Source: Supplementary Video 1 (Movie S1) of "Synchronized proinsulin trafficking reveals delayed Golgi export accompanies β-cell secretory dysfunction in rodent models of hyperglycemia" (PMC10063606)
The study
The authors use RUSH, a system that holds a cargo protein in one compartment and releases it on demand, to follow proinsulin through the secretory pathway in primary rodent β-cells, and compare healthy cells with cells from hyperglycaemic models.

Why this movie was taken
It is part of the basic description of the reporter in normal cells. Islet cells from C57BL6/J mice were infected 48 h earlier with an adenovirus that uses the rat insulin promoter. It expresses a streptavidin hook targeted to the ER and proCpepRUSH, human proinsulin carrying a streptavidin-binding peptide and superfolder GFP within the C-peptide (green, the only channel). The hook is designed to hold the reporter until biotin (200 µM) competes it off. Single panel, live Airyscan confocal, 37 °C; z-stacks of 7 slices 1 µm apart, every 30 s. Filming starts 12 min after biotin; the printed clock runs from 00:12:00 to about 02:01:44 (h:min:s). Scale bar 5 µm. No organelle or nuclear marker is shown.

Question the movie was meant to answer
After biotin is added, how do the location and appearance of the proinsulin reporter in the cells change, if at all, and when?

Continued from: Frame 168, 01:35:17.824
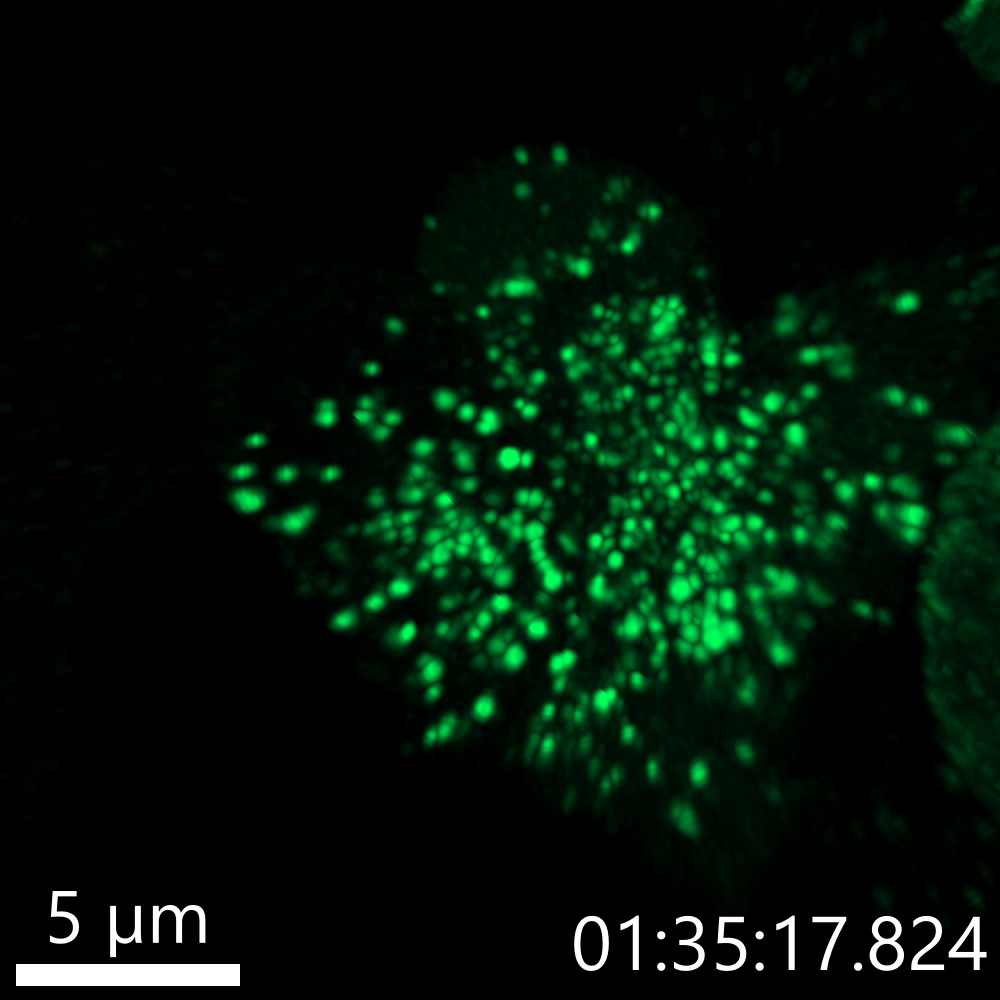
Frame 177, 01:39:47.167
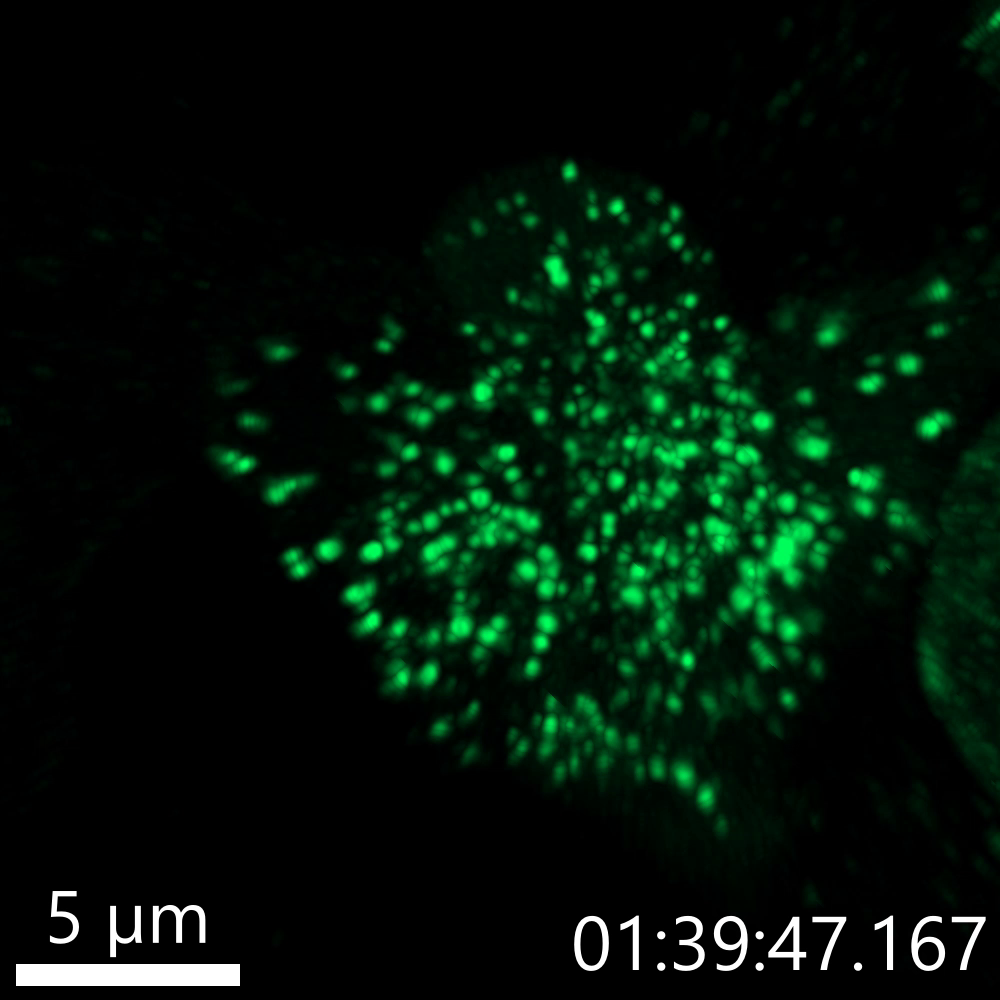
The left cell is holding more of its carriers at the periphery. From about 96 min its bodies form a longer row along the far and lower margins, and by 98 to 100 min that row is well spaced and lasting, while the central crowd loosens into groups with gaps. This strengthens peripheral retention, probably by cortical actin, though docking remains unseen.

In the upper cell, puncta line up along the right-hand side of its cap by about 97 min and several are still near that border at 100 min, so its edge pool is growing slowly while the central swarm persists. Below the junction, fine puncta gather in a band near the lower margin by 100 min, too recently to call retention.

The right cell keeps its outer reach. A bright merged patch persists or re-forms on its inner side, ending about 2 µm from its 95 min position. It could be tethered carriers, remaining Golgi cargo or unresolved overlap. Carriers remain abundant, without mass discharge.

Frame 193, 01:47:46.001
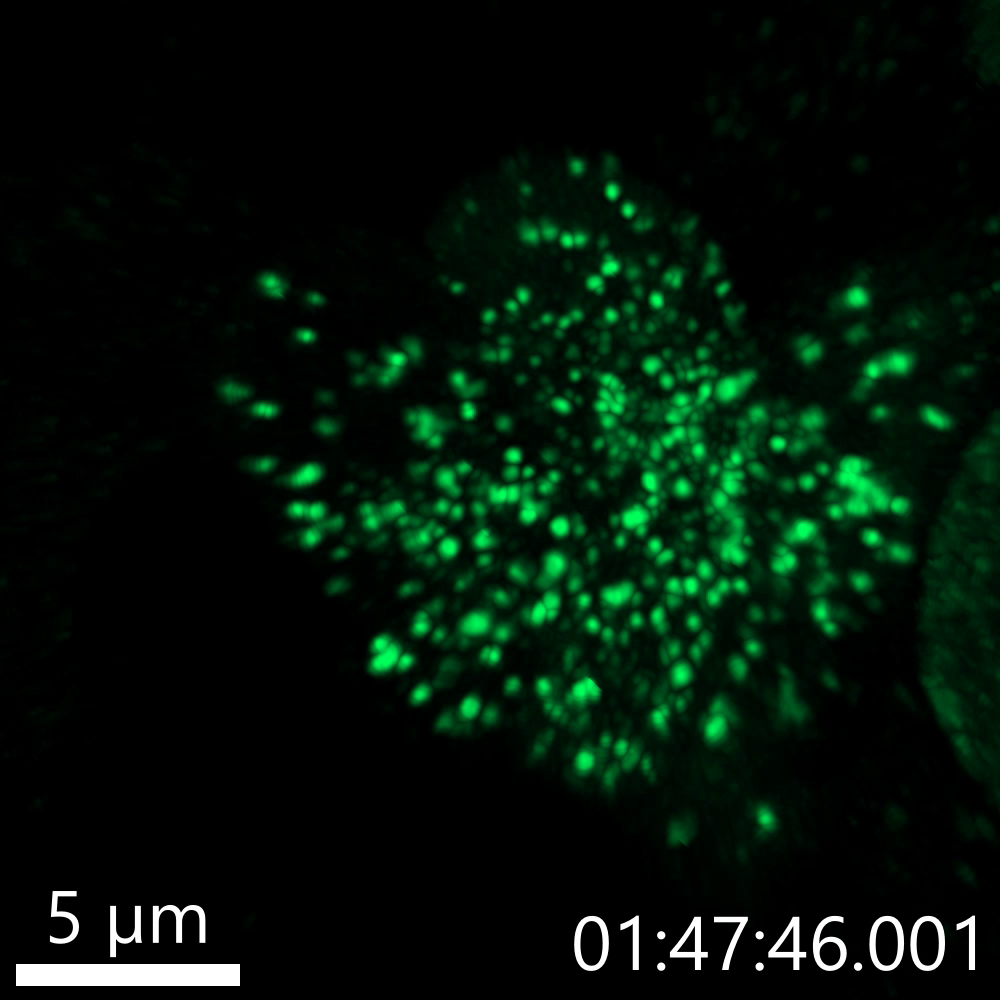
The right cell is now moving part of its inner store outward, its clearest redistribution in this late phase. The merged patch near its inner side loosens into separate round bodies at about 102 min, so much of it was crowded carriers, not one fused or remaining Golgi compartment. From about 104 min a bright clump forms roughly 2 µm farther out, and it still holds there at 108 min with bodies along the border around it. This fits transport followed by local capture, though the clump could have gathered from other carriers.

The left cell keeps its far-edge row and extends it: from about 102 min a lone body sits roughly 1.5 µm higher along that margin and stays, later joined by another. That supports a retained, slowly exchanging peripheral pool.

Below the junction, the band loosens but does not vanish, and by 105 to 108 min one or two bodies lie beyond it. The upper cell's cap puncta rearrange around a lasting central swarm. Abundant carriers remain, so mass discharge is still absent.

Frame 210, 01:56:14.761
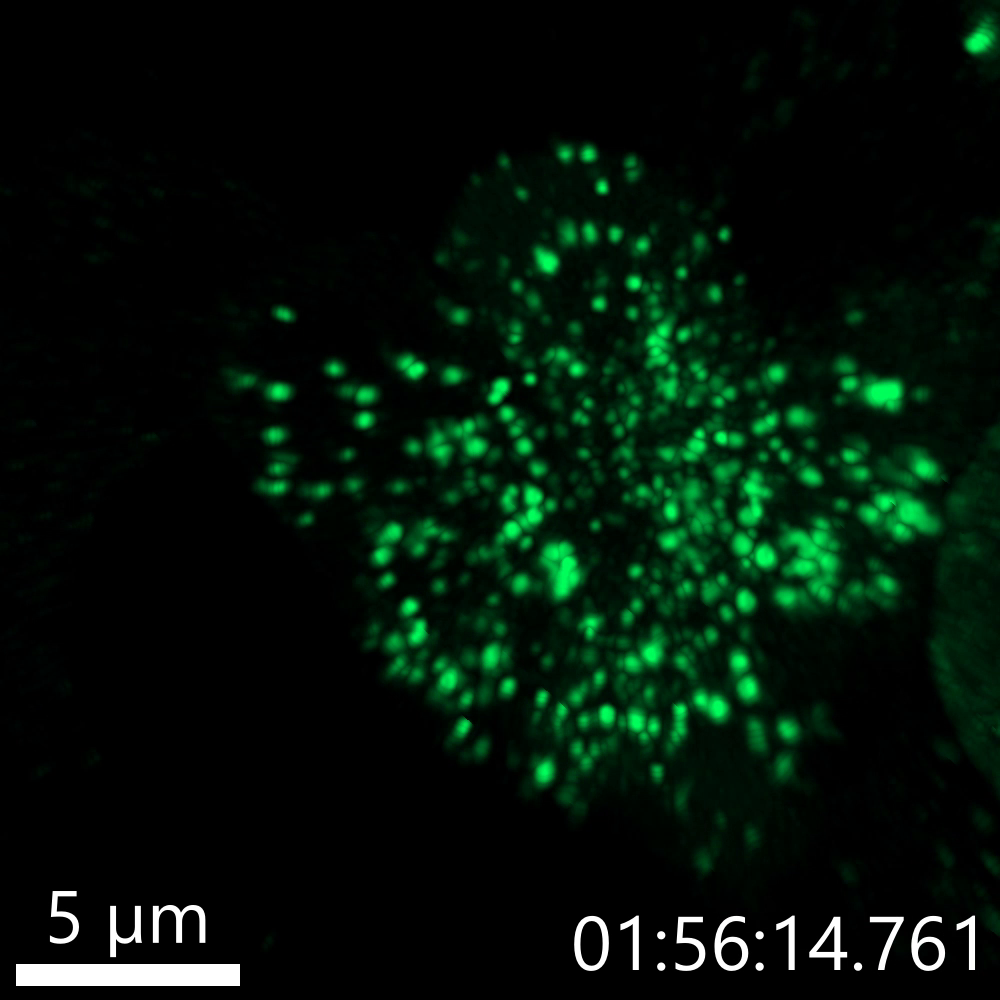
The cells remain in steady exchange, with the peripheral pools kept while individual carriers regroup. The right cell shows this best. The outer clump I read as locally captured loosens into separate bodies along the neighbouring cell's border by about 113 to 115 min. By 116 min, bright merged patches have formed at that border and another farther in, so the outer zone stays occupied but no single cluster is fixed. This favours transient crowding over a stable docking site or fusion.

The left cell keeps bodies along its far and lower margins throughout, supporting a retained but mobile pool. A bright clump near its inner side is prominent only at 116 min, too recent to interpret.

In the upper cell, puncta repeatedly occupy the cap's rim and a curved row deeper in, around a dim, sparsely filled area. That may be the nucleus after all, with carriers passing above or below it, but it is unlabelled. Its central swarm persists. Carriers stay abundant, so mass discharge is still not evident.

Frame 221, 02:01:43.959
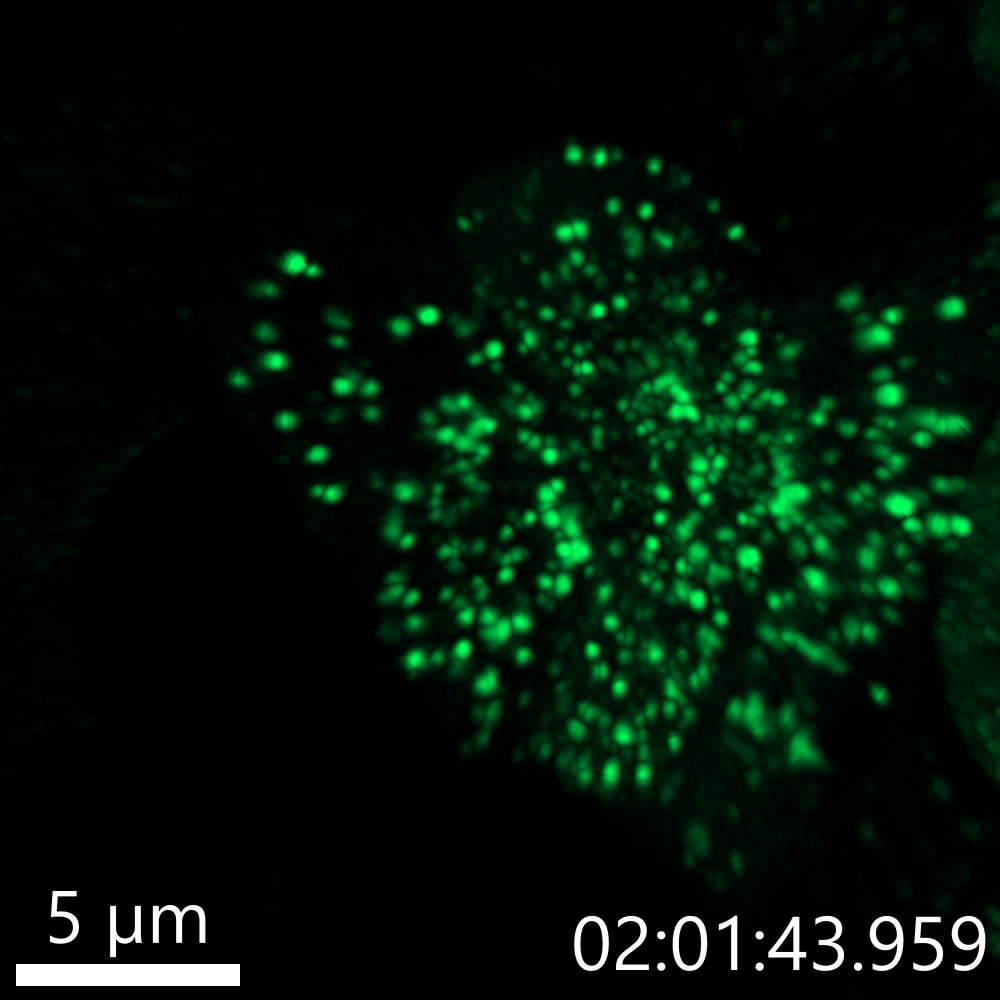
The cells end the recording in slow outward exchange, with carriers retained rather than discharged. In the left cell, the far-edge pool spreads upward along the margin from about 118 min, and by 122 min its topmost body sits roughly 1 µm higher. The clump near its inner side persists to about 121 min, then opens into a chain of round bodies, so it was probably a tethered or crowded group rather than residual Golgi.

The right cell's border crowd also separates, and from about 119 min some bodies occupy its upper-outer part. Streaks recur in its lower part; these may be carriers moving during acquisition or short files, though tubular carriers can't be excluded.

The upper cell keeps its rim puncta and central swarm. Over the recording, reporter passed from ER haze through Golgi-like ribbons or bodies into dispersed, probably immature-to-mature granules, at different times in each cell. Processing, docking and individual secretion events remain undetermined.

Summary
Β-cells fold proinsulin in the ER, pass it through the Golgi and package it into granules, a route known from other work. Here biotin should free the reporter from its ER hook so that a pool moves together. At 12 min the reporter filled the cytoplasm as ER-like haze, with faint arcs that were probably early Golgi. Between about 12.5 and 17 min the upper and left cells concentrated it into ribbons or rings, and their haze halved by about 26 to 29 min. Those structures broke into round bodies by 24 to 30 min. The upper cell dispersed fine carriers from about 32 min and had largely resolved its cluster by 52 min. The right cell's haze held steady until about 27 min and halved only by about 46 min, as beaded patches became separate bodies. One of its carriers moved out along its arm from 51 to 75 min; its main group extended after 92 min. The left cell built a lasting peripheral pool from about 74 min. By 122 min over 300 puncta occupied centres and edges. Their total signal fell by less than a tenth after 46 min, so there was no mass discharge.

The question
The reporter changes from diffuse ER-like signal to compact Golgi-like structures, then to hundreds of separate granule-like puncta. The movie shows this sequence clearly: haze at 12 min, ribbons at 13 to 17 min, round bodies at 24 to 30 min, dispersing puncta in the upper cell by 35 to 52 min, and wide distribution at 89 and 122 min. Timing differs between cells. Bleaching does not explain the lost haze, since a hazy cell at the edge of the field did not dim. It answers the question only partly in other respects. Filming missed the first 12 min, so the onset is unknown, and no cell without biotin is shown to prove release caused the change. Compartments are inferred without markers, and processing and secretion can't be judged.

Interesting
Neighbouring cells export on different schedules. The right cell lags by 15 to 20 min, and the cell beyond it still looks hazy at 122 min, though only part of it is in view. A very dim cell had separate puncta by about 21 min, before its brighter neighbours. I am confident of the differences, less so of the cause. Reporter load, hook-to-reporter ratio, ER folding or biotin access could explain them. Measuring hook and reporter levels per cell alongside ER-stress markers would test this.

Carriers look finer in the upper cell (about 0.27 µm at half-maximum) than in the left and right cells (about 0.35 µm). Mouse granules average 0.36 to 0.41 µm by electron microscopy (PMC7748794), and those near the Golgi are smaller than peripheral ones (PMC5094852). The difference could reflect maturation, cargo load or unresolved clusters; I am moderately sure of it. Correlative electron microscopy with proinsulin and convertase labelling would distinguish these.

Carriers shuttle and regroup for over an hour while the left cell keeps an edge pool. This fits the non-directional microtubule transport described in β-cells (PMC9305484), with tethering or cortical capture plausible but unproven. The left and upper cells' own margins shift by 2 to 4 µm, so reach is best judged against each cell's outline. Faster imaging with microtubule and actin markers, drug disruption and glucose stimulation would test it.

